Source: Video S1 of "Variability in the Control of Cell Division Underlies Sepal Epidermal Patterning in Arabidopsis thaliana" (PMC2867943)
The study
The mature outer (abaxial) epidermis of the Arabidopsis sepal, the outermost, leaf-like floral organ, contains cells of very different sizes. The authors combine live confocal imaging, lineage tracking and computational modelling to ask how this cell size pattern forms.

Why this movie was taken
It is part of the basic description of wild type development. One living sepal primordium was imaged every 6 h for 72 h (13 frames, single panel). Each frame is a snapshot of a 3D volume rendering of a confocal stack. Gold/orange: epidermal nuclei (pATML1::H2B-mYFP); in plants, nuclear size correlates with DNA content. Green: propidium iodide, staining cell walls. Coloured dots were added by hand: a tracked cell and all its progeny carry the same colour. In this tracking method, white outlines mark daughter nuclei of a division. Neighbouring flowers were cropped away digitally. No clock or scale bar is visible in the frames supplied.

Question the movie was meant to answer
What do individual epidermal cells and their nuclei do over this period in terms of division, nuclear size and growth, and how do tracked lineages compare?

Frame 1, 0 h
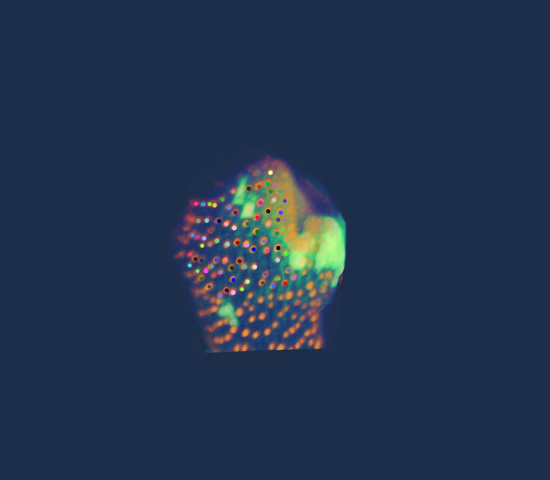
The outer epidermis of a young *Arabidopsis* sepal is a single cell layer that must expand to cover the flower bud. Its cells can do this in two ways. In the mitotic cycle, DNA replication is followed by division, giving more, smaller cells. In endoreduplication, a cell replicates its DNA without dividing, so nucleus and cell enlarge together. Mature sepals are known to mix giant, highly endoreduplicated cells with small ones. The histone reporter, driven by the epidermal ATML1 promoter, marks each nucleus, so its size gives an estimate of DNA content. Propidium iodide outlines the walls. Following each founder cell's descendants will show when it divides, when it stops, and whether neighbours behave alike.

At this point the primordium is small, and its nuclei are closely spaced and mostly similar in size. No giant nucleus stands out, so any large differences have yet to develop. Slightly larger nuclei on the face may hint at early differences or at cell cycle stage, though those at the flanks are seen obliquely. Each dot marks a founder; the nuclei toward the base are untracked. A few cells near the tip, and a larger mass on one side, are flooded with propidium iodide, which enters cells with ruptured membranes, so these are probably damaged or dead.

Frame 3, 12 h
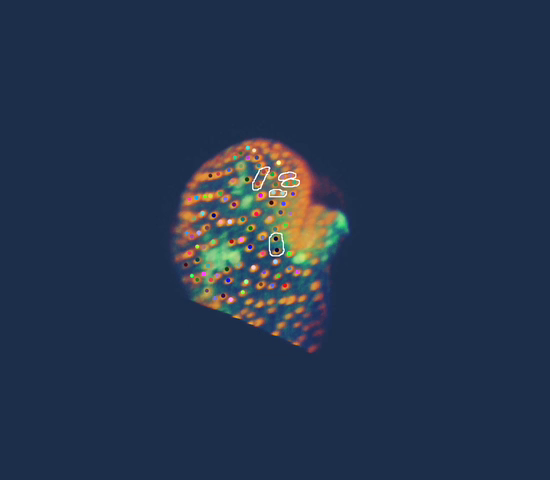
Division in the young sepal epidermis is sparse and unsynchronised. No founder is marked as dividing at 6 h, but by 12 h five have divided: four clustered near the tip and one farther down the face. Each pair shares its founder's dot colour. Most other founders still have one nucleus, so their cycles probably last longer than 12 h, and this window cannot yet tell a slow cell from one that has entered endoreduplication.

Division orientation varies too. One pair lies along the base-to-tip axis and another side by side across it, so new cells add to both length and width. Tracked nuclei keep their neighbours, as expected for cells locked together by shared walls. They move apart by about a tenth both along and across the face, suggesting that the sheet grows in both directions, though the changed view contributes. No undivided nucleus is clearly giant yet.

The large propidium-iodide mass has receded to show nuclei alongside it, so calling it probably dead tissue now looks less secure.

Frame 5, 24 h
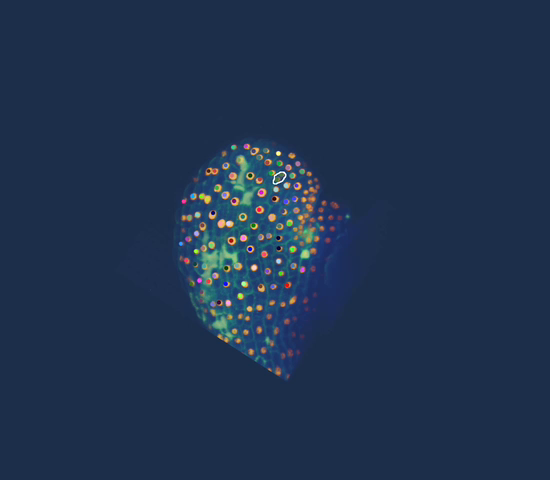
Division continues cell by cell and comes in an uneven trickle: seven divisions are marked between 12 and 18 h, five in tracked founders and two in untracked neighbours at the tip and margin, but only one marked division follows by 24 h, near the tip. The early divisions lie at the tip, toward the margin, at mid-face and low on the opposite flank, so no single front sweeps the sepal. None of the pairs marked at 12 h has visibly divided again, and most founders still have one nucleus after 24 h.

Nuclear sizes are beginning to diverge. Several undivided mid-face nuclei are now larger than daughter nuclei such as the mid-face pair born by 12 h. Endoreduplication could explain this, but so could undivided cells waiting in G2 with replicated DNA; continued enlargement without division would favour endoreduplication. The tracked field expands by roughly 6 to 10% since 12 h, across the face as much as along it, so the sheet is still growing in both directions.

Small, crowded nuclei now resolve at the margin beside the earlier propidium-iodide mass, so that region was not all dead tissue. The smaller face patches keep their places among neighbours, as damaged cells would.

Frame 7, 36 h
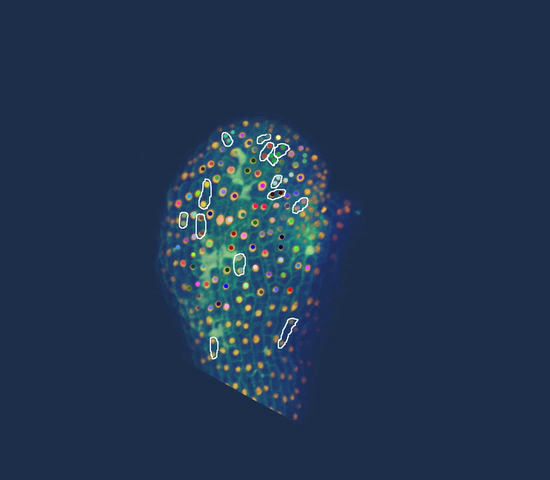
Division picks up across the epidermis: ten cells divide by 30 h and about fourteen more by 36 h, at the tip, on both flanks, at mid-face and among untracked basal cells. Several mid-face nuclei that looked enlarged at 24 h divided by 30 h, leaving pairs of smaller nuclei. They were therefore probably G2 cells preparing for mitosis, which weakens my hint that they were endoreduplicating. Other large nuclei nearby remain undivided at 36 h and are better candidates, though still unproven.

Some lineages near the tip now enter a second round. In one, two sisters divide in the same 6 h interval; in another they appear to divide in successive intervals. Many founders elsewhere still have one nucleus, so cycle length or commitment clearly differs between neighbours, with related cells sometimes staying in step.

Since 24 h tracked nuclei have spread about 10% along the axis and 3 to 9% across it, least across the lower rows, so lengthwise growth leads only slightly.

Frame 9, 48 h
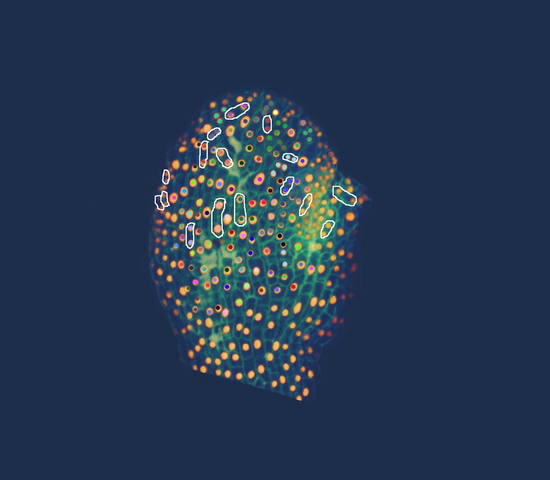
Nuclear size alone still does not reveal which cells have left the mitotic cycle. The large pink-tracked nucleus at mid-face and one beside it stay single through 42 h, then divide by 48 h, so I must withdraw them as candidates for endoreduplication; they were more likely late-dividing cells in long G2. Their daughters lie about twice as far apart as the blue-tracked sisters born lower down by 42 h, so the mother cells had probably grown long before dividing. The magenta-tracked nucleus below the tip is now a better candidate: it has enlarged from 36 to 48 h without dividing.

About fifteen divisions are marked in each 6 h interval, first mainly at the tip and margin, then more at mid-face and on the flank. None is marked in the basal third. In a blue-tracked lineage, one sister appears to redivide while the other waits, so relatives need not stay synchronised.

Since 36 h the spacing between the tip and the magenta-tracked nucleus has grown by about a third, but below that nucleus the field lengthens only about 5 to 11% and widens 4 to 8%. Most of the tip stretch appears by 42 h, so a changed tilt probably exaggerates it.

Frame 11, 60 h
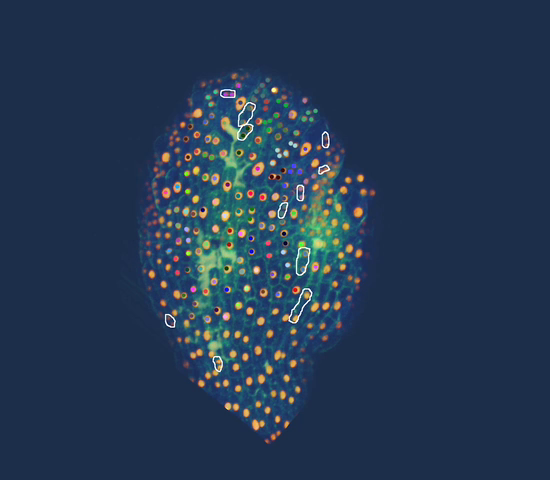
Neighbouring lineages are now clearly diverging: some cells keep dividing into clusters of small cells, while others enlarge without dividing. The magenta-tracked nucleus below the tip grows again through 54 and 60 h, to roughly twice its projected area at 24 h, making it one of the largest on the face and my strongest candidate for endoreduplication. It is also about one and a half times as long as wide, and elongated nuclei are known to mark endoreduplicating giant cells in other sepals (PMC5333958). A blue-tracked nucleus toward the margin and a large one near the tip also enlarge undivided. Between them, the pale-tracked lineage has reached about six small nuclei, so position alone does not set a cell's fate. DNA content is inferred from size, and a very long G2 remains possible.

About twenty divisions are marked by 54 h but only about eleven by 60 h, possibly because more cells are slowing or leaving the mitotic cycle, although one interval is weak evidence. Basal cells now divide too, especially along one flank by 54 h, so the quiet base at 48 h was not permanent arrest.

The tracked field lengthens about 11% and widens 3 to 10%, more across the upper face than lower down; a changing view may contribute.

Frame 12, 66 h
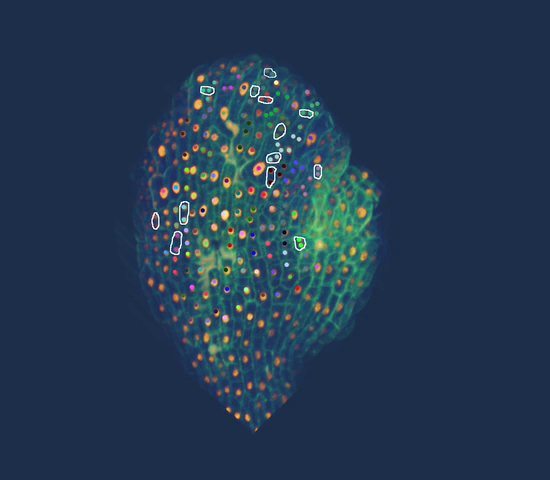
Division continues, but mostly in the upper half, and now some lineages make small cells much faster than their neighbours. Thirteen divisions are marked, against about eleven at 60 h, so the drop after 54 h has levelled off rather than become a general shutdown. None is marked in the basal third.

Beside the large magenta-tracked nucleus, one dark-tracked nucleus divides while its close neighbours of the same lineage wait, making four. The pale-tracked lineage also adds a small pair. Repeated division near the tip could include stomatal precursors, but that is a guess. The magenta-tracked nucleus, the blue-tracked one toward the margin and the large ones near the tip remain undivided; they enlarge little in this interval, yet their persistence still favours endoreduplication.

Spacing increases about 20% between the tip and the magenta-tracked nucleus but hardly at mid-face. The base looks foreshortened, so tilt makes this poor evidence of tip-focused growth. Walls now outline many cells in the flank mass, confirming that much of it is organised tissue.

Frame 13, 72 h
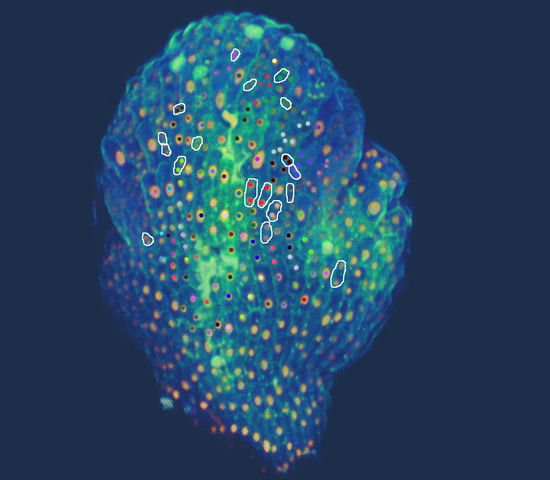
Over the final 6 h, the epidermis keeps making small cells around persistent large ones, so the two cell behaviours end up side by side. About 18 divisions are marked, up from 13, so proliferation is not shutting down generally; most are in the upper half and at mid-face. Both red-tracked sisters below the magenta-tracked nucleus divide along the sepal axis, showing close synchrony. In the adjoining dark-brown lineage only one cell divides, making five nuclei beside the magenta-tracked cell's one.

That nucleus, the blue-tracked one toward the margin and the large ones near the tip remain undivided. Early exit into endoreduplication, while neighbours continue mitosis, is the best explanation, although DNA was not measured.

Tracked nuclei spread about 13% lengthwise below the magenta-tracked nucleus, about 10% across mid-face and only about 4% above it, so the hint of tip-focused growth at 66 h was probably tilt. Newly bright propidium-iodide patches near the tip may be damaged cells. The flank mass is perhaps an adjacent sepal.

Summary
The sepal's outer epidermis expands as one sheet. Its cells share walls and do not slide past each other, but each runs its own cell cycle. At 0 h, nuclei are mostly similar in size. Five divisions are marked by 12 h, seven more by 18 h (five of them in tracked founders) and one by 24 h. From 30 to 72 h, roughly 10 to 20 are marked per 6 h, scattered and more often toward the tip and mid-face than the base. Some large nuclei divide at 30 and 48 h, so they were probably in long G2. Others, notably the magenta-tracked nucleus, enlarge from 36 to 60 h and remain undivided at 72 h, probably through endoreduplication. Neighbouring lineages meanwhile form groups of four or more small nuclei. Between 24 and 72 h, distances between tracked cells grow about 1.5-fold along the axis (more near the tip), and across it from about 1.2-fold in the lower rows to 1.5-fold in the upper face, though tilt affects these values. Growth therefore continues in both directions around dividing and non-dividing cells alike. Division in sepals is known to stop at the tip first (PMC9931181); that arrest is not evident here by 72 h.

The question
Individual cells follow different schedules: some divide repeatedly, some divide once or late, and some never divide. A few of the undivided ones enlarge their nuclei strongly. Neighbouring lineages consequently diverge: at 72 h the magenta-tracked founder is one large nucleus beside a dark-brown lineage of five. Size differences thus arise from when, and whether, cells stop dividing. The movie answers clearly for division and lineage (12 to 72 h), and partly for nuclear size (36 to 72 h). DNA content, permanent exit and individual cell growth rates are not measured. It does not show what triggers the choice. In other sepals, chance peaks of the transcription factor ATML1 during G2 favour endoreduplication (PMC5333958).

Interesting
1. Several lower tracked founders, including the blue- and red-tracked ones, stay single from 0 to 72 h without giant nuclei. They could be slow-cycling, paused in G2 or only slightly endoreduplicated. The lack of division is fairly certain, its cause is not. Longer imaging with S-phase and G2 reporters, plus DNA quantification, would test this.

2. Large undivided nuclei become elongated: the magenta-tracked one goes from nearly round at 24 h to about 1.7 times as long as wide at 72 h, its long axis roughly 30 degrees off the sepal axis. Elongated nuclei are known to mark endoreduplicating giant cells (PMC5333958), which supports that reading. Cell elongation or cytoskeletal pulling could stretch them; the shape is fairly certain, the cause is not. Segment nuclei and cells in 3D, then perturb actin or nuclear-envelope proteins.

3. Both red-tracked sisters divide by 72 h, with other divisions close by, yet the adjoining dark-brown lineage splits unevenly. Inherited cycle state or local signals might coordinate timing; chance is also possible, so confidence is low. Compare sister and neighbour division times with shuffled lineages across many sepals, using shorter imaging intervals.

